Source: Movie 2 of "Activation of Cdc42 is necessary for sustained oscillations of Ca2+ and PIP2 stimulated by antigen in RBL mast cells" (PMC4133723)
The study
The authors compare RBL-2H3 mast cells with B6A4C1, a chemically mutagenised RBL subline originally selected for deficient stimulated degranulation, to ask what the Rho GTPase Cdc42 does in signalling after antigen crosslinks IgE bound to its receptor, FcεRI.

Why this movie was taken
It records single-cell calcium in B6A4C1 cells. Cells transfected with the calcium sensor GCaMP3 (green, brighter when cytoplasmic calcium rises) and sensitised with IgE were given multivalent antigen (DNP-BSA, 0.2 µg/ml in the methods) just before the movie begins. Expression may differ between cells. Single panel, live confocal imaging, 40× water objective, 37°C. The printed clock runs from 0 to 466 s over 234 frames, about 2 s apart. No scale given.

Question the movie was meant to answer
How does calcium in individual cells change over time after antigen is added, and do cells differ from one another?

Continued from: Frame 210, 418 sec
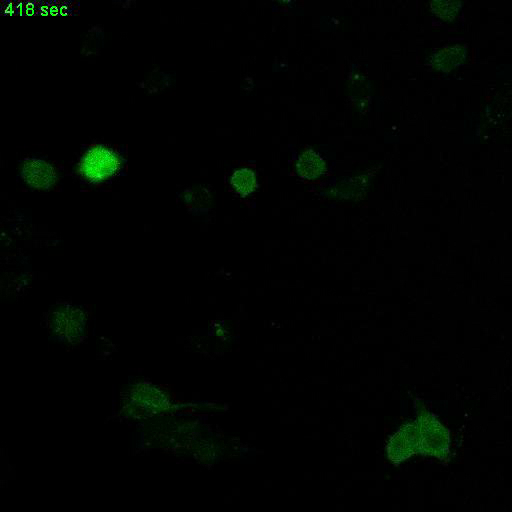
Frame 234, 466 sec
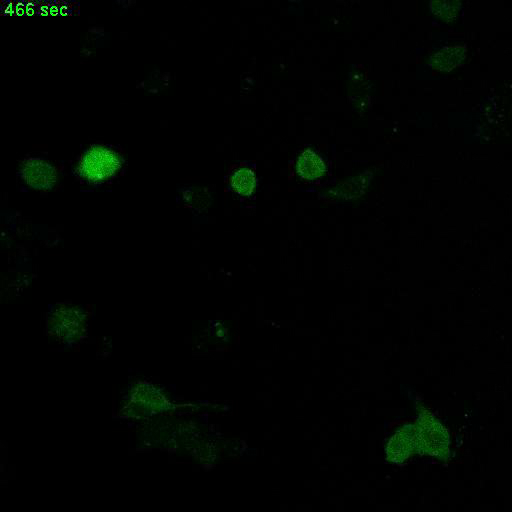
Several mast cells are still firing at the end, the large soft-edged cell on raised calcium and the central cell in separate spikes. The soft-edged cell's GCaMP3 signal drops by about 40 per cent by 426 seconds, rebounds at 434 to its strongest level since the first two minutes, then swings more weakly, lower at 440 and 460 and higher at 452 and 466. The oval neighbour makes only small swings and the cell's outline persists, so refocusing is unlikely. IP3 receptors probably still release pulses while Orai influx refills the stores.

The central cell fires at 430 and again at 450–452, nearly doubling each time for about 4 seconds, and is rising once more at 466. Intervals near 20 seconds suggest that it has resumed oscillating. The rounded cell on its right also starts to rise at 466. At 440 the long process brightens about threefold for one frame while its body stays level, the third such event, which suggests that this thin compartment can signal alone.

The trio shows no clear new round. These cells thus began signalling at different times and end divergently, perhaps because receptor signalling, store refilling or calcium extrusion differs between them.

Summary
In RBL cells generally, antigen crosslinking of IgE-bound FcεRI activates PLCγ. IP3 then releases ER calcium, and store depletion opens Orai channels. GCaMP3 reports only the resulting cytoplasmic calcium.

Here, the mast cells showed no identifiable response until 22 seconds, although refocusing at 6–14 seconds could hide a small early rise. Three cells then fired by 24 seconds, and more were recruited singly through 42 seconds, suggesting that each reaches its own release threshold. Some transients lasted only about 8 seconds; others stayed high for 20 to 40. From 44–48 seconds several cells fired again, and two cells of the trio repeated, with shrinking spikes, until about 114 seconds. Most cells then quietened, probably as IP3 fell and pumps cleared calcium.

Two neighbours did not: the large soft-edged cell pulsed about every 20 seconds and the far-left oval cell about every 15, both on raised calcium, probably sustained by Orai influx. Brief isolated spikes returned later, notably in the central cell at 264, 384–386, 430 and 450–452 seconds. Focus steps about every 60 seconds limit reading of slow, small changes.

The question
The movie answers this clearly in kind, but only partly in amount. Individual cells respond after a lag, asynchronously, and with different patterns. The 24, 28, 30 and 42 second frames show staggered onsets; 48–54 show second spikes; 56 shows the outer trio cell high while its tapering partner falls. After two minutes, late rises are mostly small, up to about two and a half times each cell's floor.

The companion movie, probably parental RBL-2H3, differs: the eighteen bright cells sampled there start between about 30 and 230 seconds and then spike repeatedly, most of them to three or more times their floor, for minutes. So these cells start together more closely but sustain large oscillations less. That is one field each, with no Cdc42 manipulation in either, so it cannot show that Cdc42 is the cause. Absolute calcium and the responding fraction cannot be given, because sensor expression varies, the brightest cells may saturate and focus shifts. Granule release is not reported.

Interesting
1. The trio's middle cell preceded its outer neighbour in six successive rounds, by 4 to about 8 seconds. This could be weak coupling through gap junctions or ATP, or independent oscillators keeping their offset. Confidence in the order is high for the first four rounds and moderate for the last two, in coupling low. Compare timing in many touching and separated pairs, then add carbenoxolone or apyrase.

2. Thin processes may be a separate calcium compartment. The long process led its body at 26 seconds, the trio's tapering process led at 28, and the long process later brightened alone for single frames at 282, 400 and 440. A high surface-to-volume ratio could favour local release or entry. Confidence in the local events is moderate, because a brief movement into focus could mimic them. Image faster in three dimensions with a calcium-insensitive co-marker.

3. Two adjacent cells kept oscillating for over seven minutes with different periods while most neighbours quietened. They may have stronger influx, weaker extrusion or longer IP3 production. Confidence in the persistence is high, in its cause low. Use a lower-affinity ratiometric sensor, then remove external calcium or block Orai; measure clearance rates and IP3 with a biosensor.

